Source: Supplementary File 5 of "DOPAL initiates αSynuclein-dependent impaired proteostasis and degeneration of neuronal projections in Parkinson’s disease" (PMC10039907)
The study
The authors test how DOPAL, a reactive breakdown product of dopamine, affects the protein αSynuclein in neurons, using cultured neurons, cell lines, mice, zebrafish and human brain tissue.

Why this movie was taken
It belongs to a pulse-chase experiment in primary rat cortical neurons expressing αSyn-TimeSTAMP-YFP-miniSOG. A 4 h pulse of the drug BILN-2061 makes newly produced αSynuclein fluorescent (YFP, green); the drug is then washed out and this labelled pool is followed. Nocodazole (5 µg/ml) is present to disrupt microtubules and so exclude axonal trafficking. The file is one of a pair, nocodazole alone or nocodazole plus 100 µM DOPAL; from the file order this is probably the one with DOPAL, but the caption does not say. Single panel, confocal z-stacks, 40X objective, one stack every 30 min; the text states 18 h, the printed clock runs to about 19 h. The colour bar at bottom right marks time, not intensity. No scale bar.

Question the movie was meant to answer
With axonal transport blocked, how do the amount and distribution of labelled αSynuclein change over time in the cell body and at the peripheral terminals?

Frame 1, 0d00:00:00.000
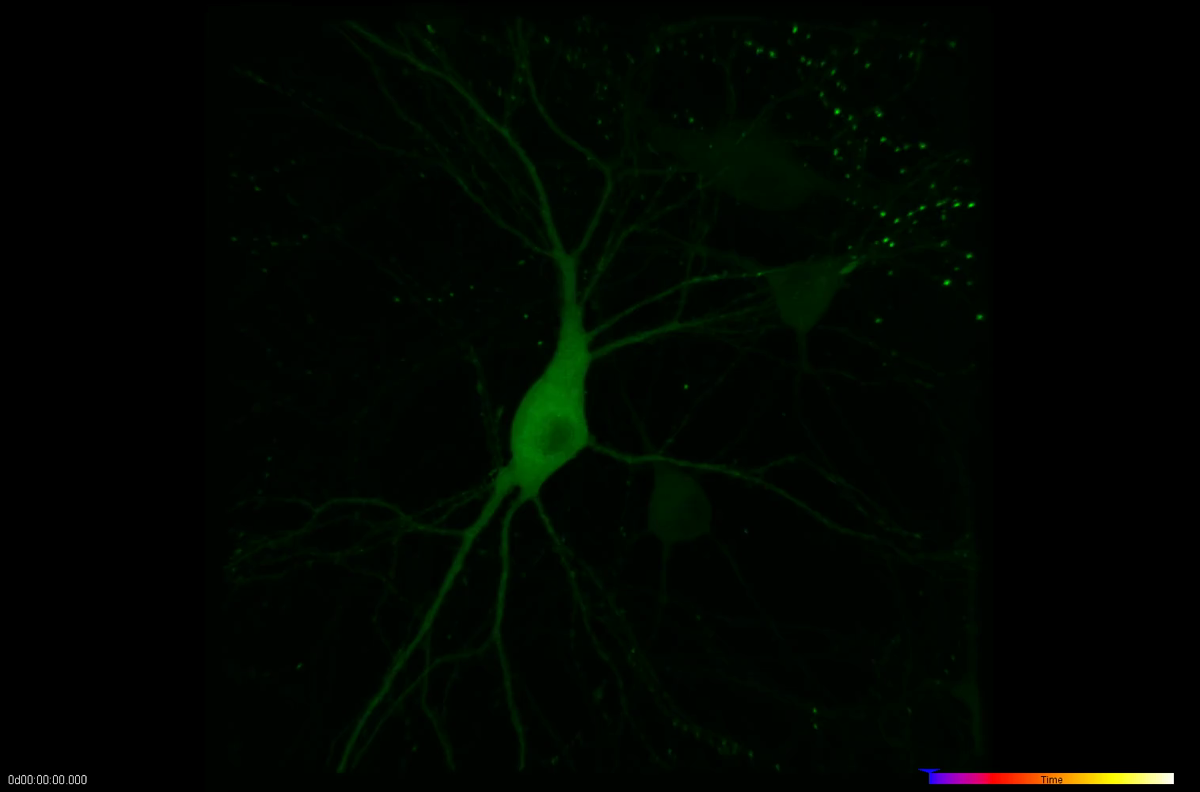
The labelled αSynuclein is a timed cohort. In TimeSTAMP, a built-in viral protease normally disables the YFP tag. BILN-2061 blocked that protease for 4 h, so copies made during the pulse kept an intact YFP; copies made after washout should stay dark. Apart from some late YFP maturation, the signal should now change only through movement, release or breakdown of this cohort. αSynuclein is made mainly in the cell body, travels down the axon largely by slow transport, and concentrates on synaptic vesicles in presynaptic terminals. Nocodazole depolymerises microtubules to block that supply, so the movie can ask whether soma and terminals each keep or lose their own protein, probably with DOPAL present.

At the start, the brightest neuron, pyramidal in shape with a thick apical dendrite and several basal ones, holds αSynuclein smoothly through its soma and dendrites, as expected of a mostly soluble protein, with no obvious inclusions. Its nucleus is dimmer than the cytoplasm. Three neighbouring somata, a large upper one, a triangular one and a round one, are fainter, through lower expression or a different depth. Bright puncta scattered along thin processes, densest beyond the large upper and triangular neighbours, are probably presynaptic boutons that were already loaded; their parent neurons cannot be identified. The dendrites look continuous and unbeaded, so the cell appears healthy.

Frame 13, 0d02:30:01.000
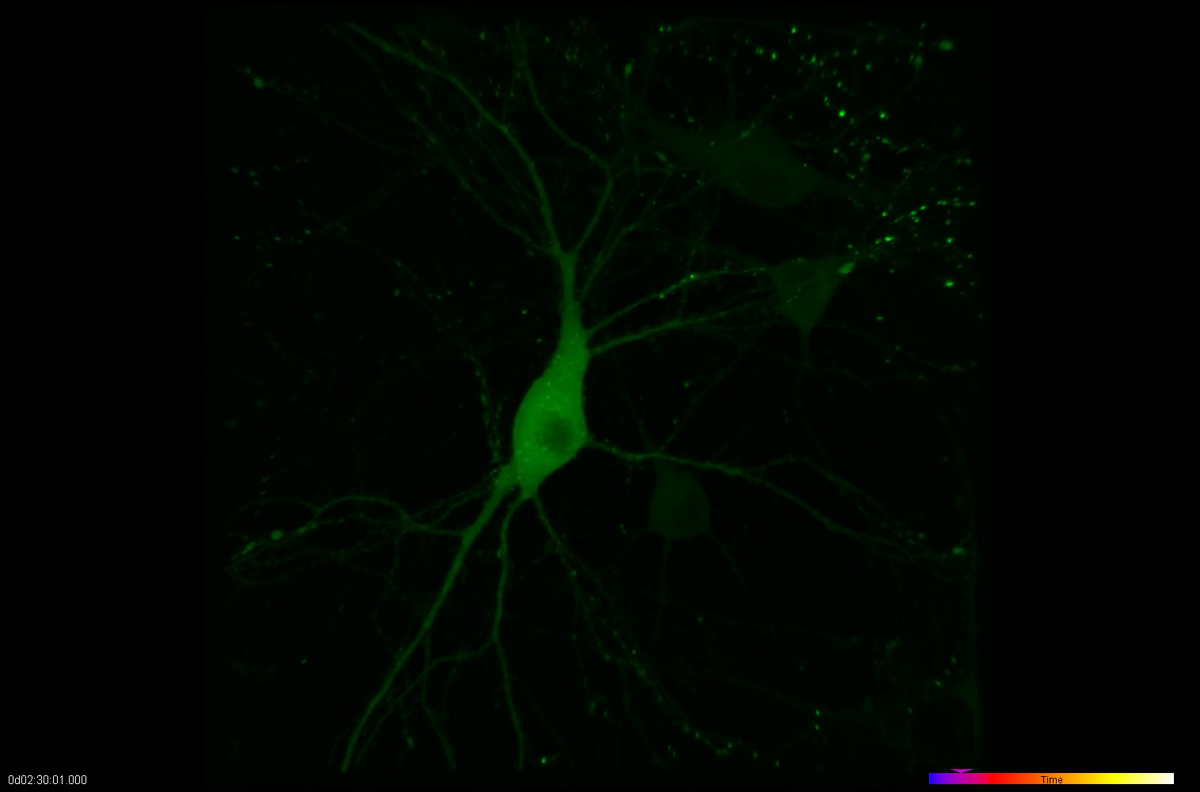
Over these two and a half hours, part of the labelled αSynuclein shifts from an even spread into small clusters, while the pool as a whole has not visibly drained. The bright soma gains about a tenth in brightness by 1 h and keeps most of it, which late YFP maturation could explain. Fine puncta appear in its cytoplasm, barely visible at 1 h and clear by 2.5 h, while the nucleus stays dim. These could be αSynuclein on vesicles or in endolysosomes, which nocodazole scatters along with the Golgi in other cells, or early assemblies promoted by DOPAL; this movie alone cannot separate them.

Thin processes beside the soma also become more beaded, as does a process running from the base of the apical dendrite toward the triangular neighbour. A few larger swellings form on distal processes. Loss of microtubules probably stalls cargo there, so protein already in the processes collects locally. Most of the original bouton-like puncta persist, about nine in ten beyond the upper and triangular neighbours, so terminals keep their αSynuclein for now. The main dendrites remain intact, which argues against general degeneration, although swellings on thin processes can be an early sign of transport failure.

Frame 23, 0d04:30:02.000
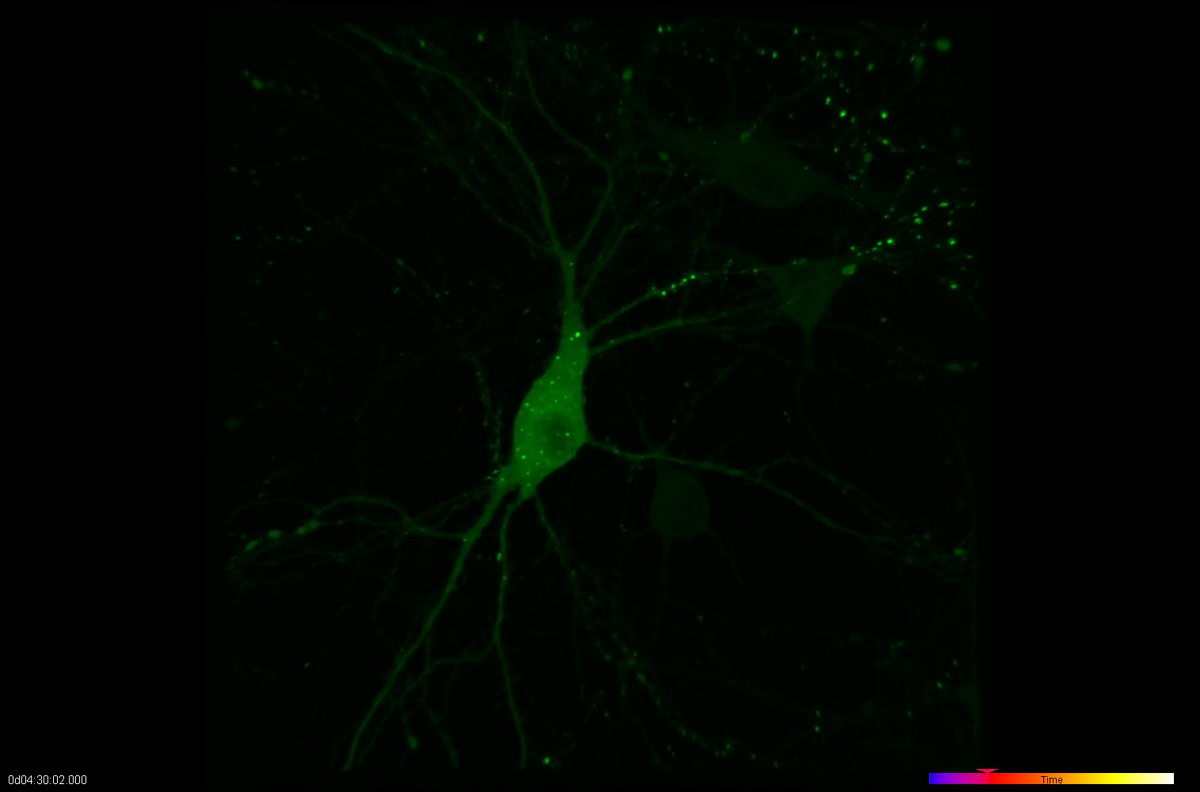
The bright neuron is now concentrating some of its labelled αSynuclein into discrete bodies. The fine somatic puncta become rounder and brighter, step by step from about 3 h. Because newly made copies should be dark, they probably draw on the existing soluble pool. The brightest forms at the base of the apical dendrite by 3.5 h and keeps brightening.

The diffuse cytoplasmic signal falls by about 15% meanwhile, but the puncta still hold only about 1% of the soma's signal, and neighbouring somata without bodies dim by a similar fraction. Breakdown, export or bleaching therefore accounts for most of the dimming; capture into puncta is a small part.

The bodies stay scattered through the soma, as expected if microtubules cannot gather organelles near the nucleus. Endolysosomal capture and DOPAL-promoted assembly both remain possible; YFP variants generally dim in acid, so strongly acidic lysosomes are a less easy fit.

Beads along the process toward the triangular neighbour brighten at nearly fixed positions, suggesting local retention. Many terminals beyond that cell and the upper neighbour stay bright, whereas some terminals and fine distal processes fade, so peripheral sites are beginning to diverge. The main dendrites remain continuous.

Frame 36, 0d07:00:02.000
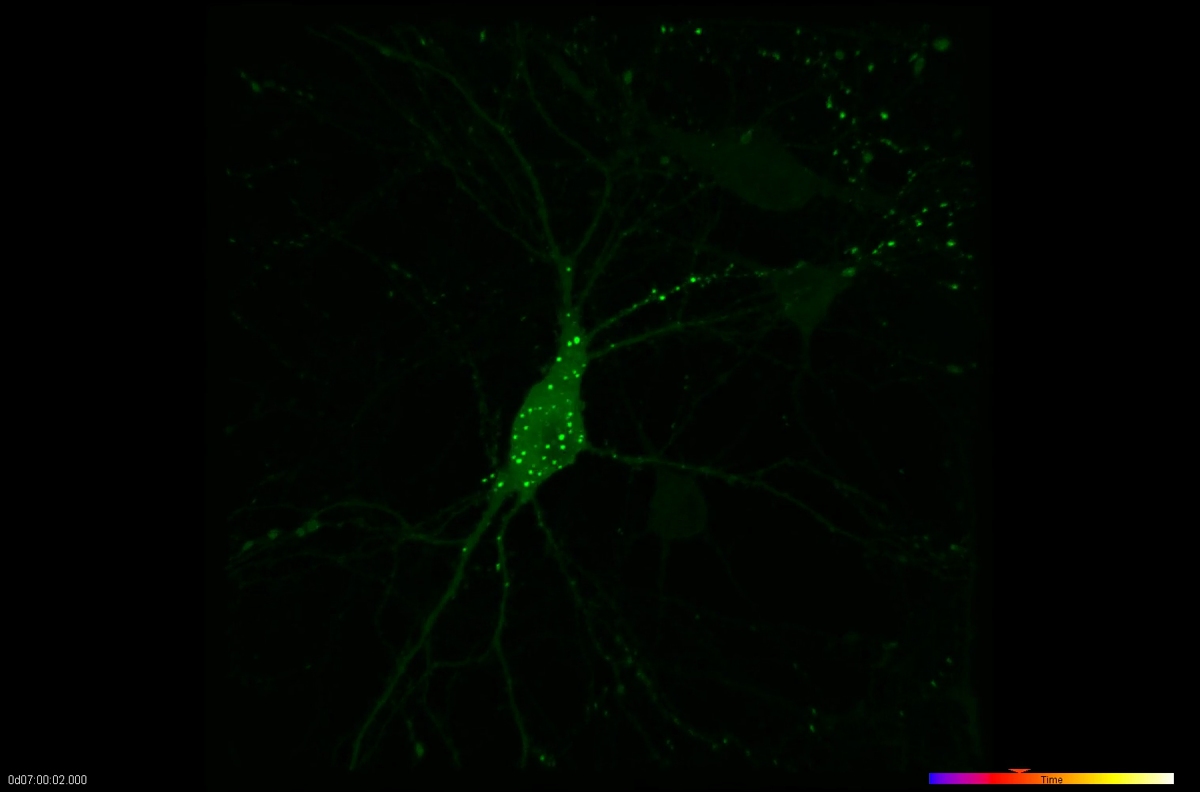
The bright neuron now packs αSynuclein into bodies in earnest. From about 5 h the somatic puncta multiply as well as brighten; by 6.5 h dozens fill the soma, and by 7 h they are larger and rounder. Bodies rise from about 1% to roughly a tenth of the soma's signal, while the cytoplasm between them dims by about a fifth and the soma's total falls only slightly. That balance fits recruitment of existing protein, either by assembly or by capture on endolysosomes; some fusion is possible. The round and triangular neighbours dim nearly as much without visible bodies, so breakdown or bleaching probably adds to the diffuse loss. Their lack of bodies hints that clustering depends on αSynuclein concentration, although weak puncta could go undetected. Similar bodies now mark the bright neuron's proximal dendrites.

Along the process toward the triangular neighbour, beads enlarge and brighten, and new ones appear nearer the bright soma, while a few close neighbours seem to join. αSynuclein therefore still gathers locally despite nocodazole. Most distal terminals persist but some are dimmer, and the fine beaded processes beside the soma fade, which suggests peripheral loss or dispersal, though bleaching could contribute. The dendrites remain continuous.

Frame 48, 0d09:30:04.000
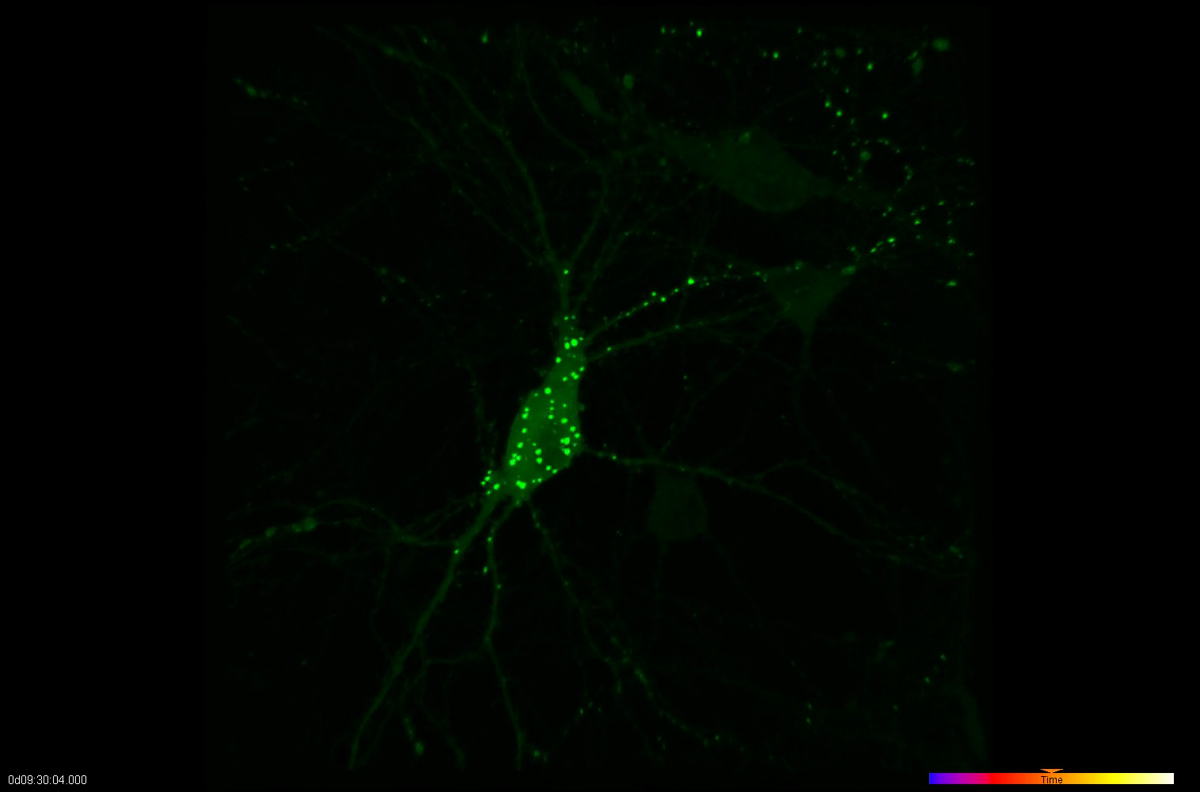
The bright neuron has moved from mainly adding αSynuclein bodies to enlarging and grouping them. From about 8 h the somatic bodies grow steadily larger and brighter without an obvious rise in overall number; their average area grows by more than half. Several now sit in touching pairs or small groups, and a cluster builds beside the base of the basal dendrites. The small body next to the large apical one grows to nearly match it. Continued recruitment and some fusion could both contribute. Neighbours that stay distinct suggest vesicles or gel-like assemblies rather than freely merging liquid droplets, though resolution limits this. Positions shift between time points, so nocodazole has not abolished short-range movement.

The cytoplasm dims only slightly, so a soluble reserve remains, and the soma's total stops falling and edges up. The round and triangular somata stay diffuse and nearly constant and the upper one brightens slightly, which makes heavy bleaching in this interval less likely.

Along the process toward the triangular neighbour, beads continue to extend closer to the bright soma. Many distal terminals persist, some dimmer, while others are lost, and the main dendrites remain continuous.

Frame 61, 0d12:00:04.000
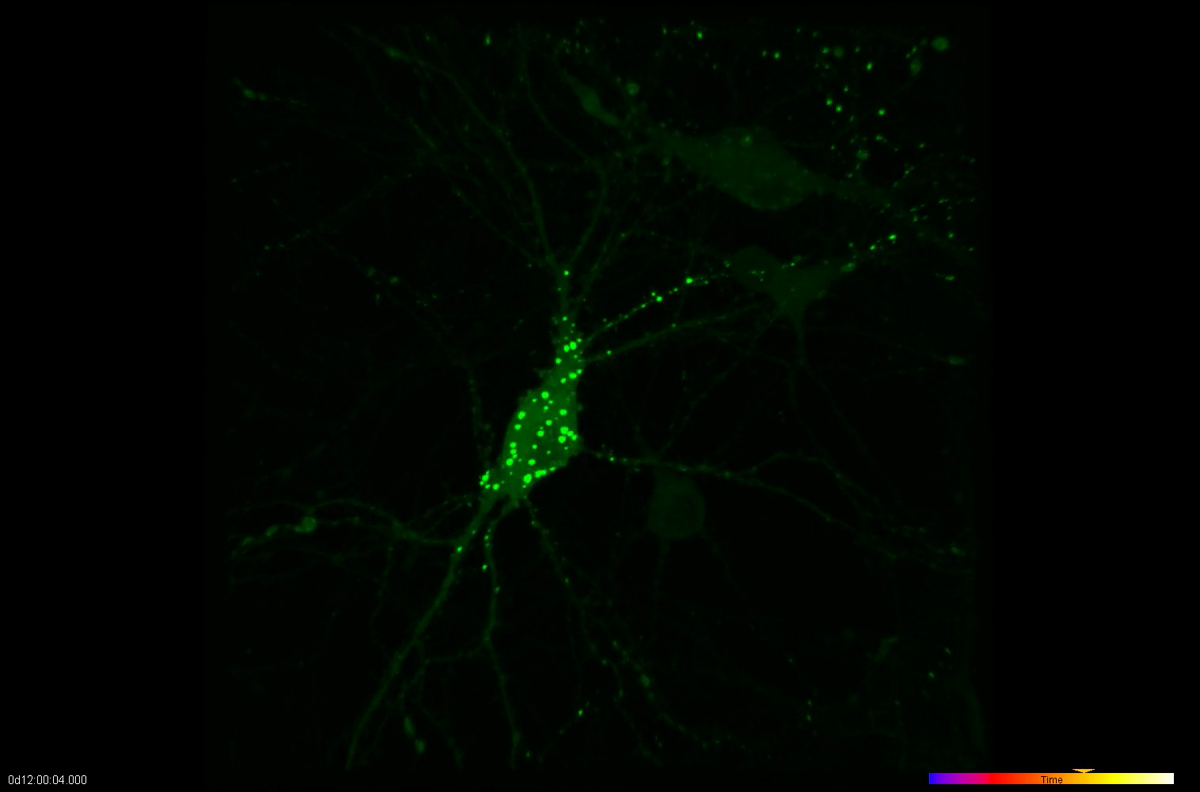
The bright neuron is now consolidating its αSynuclein into fewer, larger bodies. At the base of the basal dendrites, several small bodies give way to a few bigger ones, and along the lower edge of the soma they gather into a nearly continuous row. Small bodies have become scarcer mid-soma, so fusion or clustering probably adds to recruitment, and short-range movement evidently persists. This weakens the argument from bodies staying distinct, but homotypic endolysosome fusion and coalescing assemblies would look alike here.

The cytoplasm stops dimming and brightens slightly while the bodies grow, so the soma's total signal rises by about a tenth. Transfer from the soluble pool cannot do this alone; inward movement, late YFP maturation or some newly labelled protein must add. The upper neighbour's soma brightens by about a third and shows small puncta from about 11 h, so clustering is not exclusive to the brightest cell.

The periphery differs: terminals beyond the triangular neighbour dim or vanish, whereas those beyond the upper neighbour keep most of their combined signal. Uniform bleaching fits poorly; local breakdown, release or dispersal is likelier. From about 11 h a faint rounded outline appears beside the triangular neighbour, perhaps its soma shifting or another cell. The bright neuron's main dendrites remain continuous.

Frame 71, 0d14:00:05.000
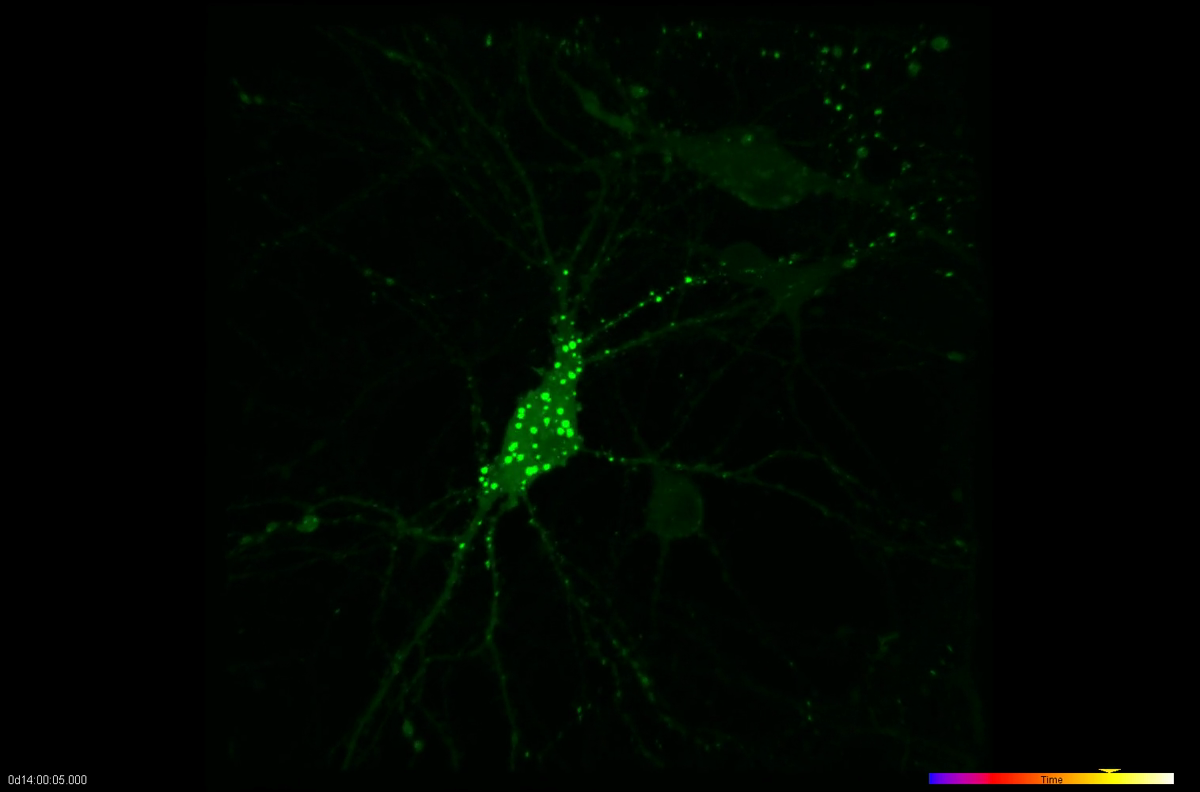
Consolidation of αSynuclein in the bright neuron slows to rearrangement. The largest bodies grow only modestly. Those near the apical dendrite barely move, while mid-soma bodies shift, pair and regroup. The lower-edge row has reopened into a touching pair and a separate body, so that row reflected at least partly reversible clustering rather than fusion alone.

The cytoplasm between the bodies brightens by about a tenth. The upper neighbour's soma gains slightly and the round neighbour's by nearly half, while the triangular soma dims. Such unequal changes fit poorly with one focus drift, although depth could still affect single cells. Bodies therefore persist without draining the soluble pool, and some new labelled αSynuclein is probably entering it, through residual BILN-2061 or slow YFP maturation.

The upper neighbour's puncta become more distinct, and the first small puncta appear along the edge of the round neighbour's soma. Clustering may thus simply be later or weaker where αSynuclein is scarcer.

In the periphery, the surviving terminals and beads along the process hold position, so the earlier loss has paused. A swelling on a distal process toward the left basal dendrites keeps enlarging. Puncta stand out more along the bright neuron's basal dendrites, but their main shafts remain continuous, with no overt fragmentation.

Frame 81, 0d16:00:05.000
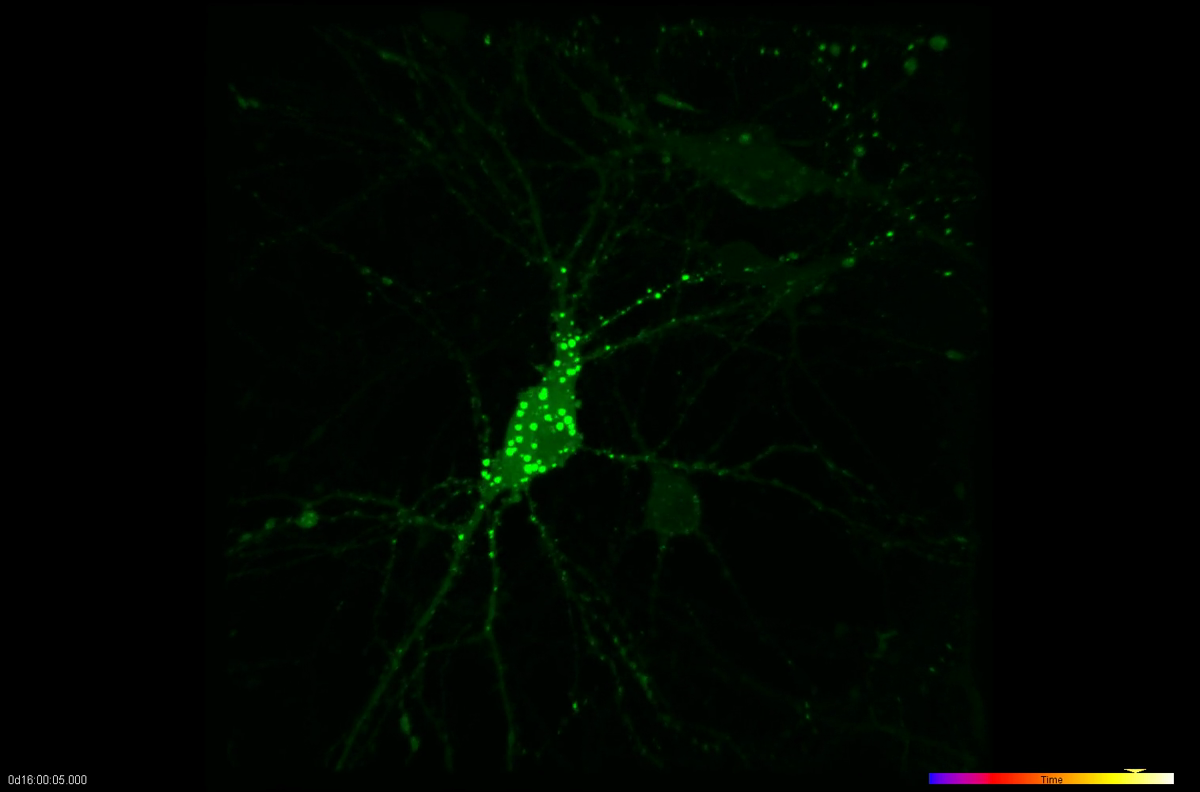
The bright neuron now gains diffuse αSynuclein signal while its bodies enlarge slightly. Cytoplasm and bodies each brighten by about a tenth, and the basal dendrites and their puncta brighten too. The round neighbour's soma also brightens and gathers small puncta along its outer edge, whereas the upper neighbour dims slightly. A closed, labelled cohort cannot grow. Residual labelling of new copies is probably the simplest explanation, since two cells gain signal; late YFP maturation or return from processes could add. Shrinkage contributes little, because the soma's outline is only about 3% smaller. Transfer from soluble protein into bodies is not enough.

The bodies keep regrouping: the lower-edge pair becomes a tight cluster, and one member of the trio on the opposite side enlarges, probably by recruitment or fusion. Apical bodies barely move.

Beads toward the triangular neighbour persist, with more signal between them, and nearly all the remaining distal terminals hold, so peripheral loss remains slow. By contrast, the triangular neighbour's soma becomes fainter, perhaps reflecting its own loss or a depth change. The bright neuron's main dendrites stay continuous, with no overt degeneration there.

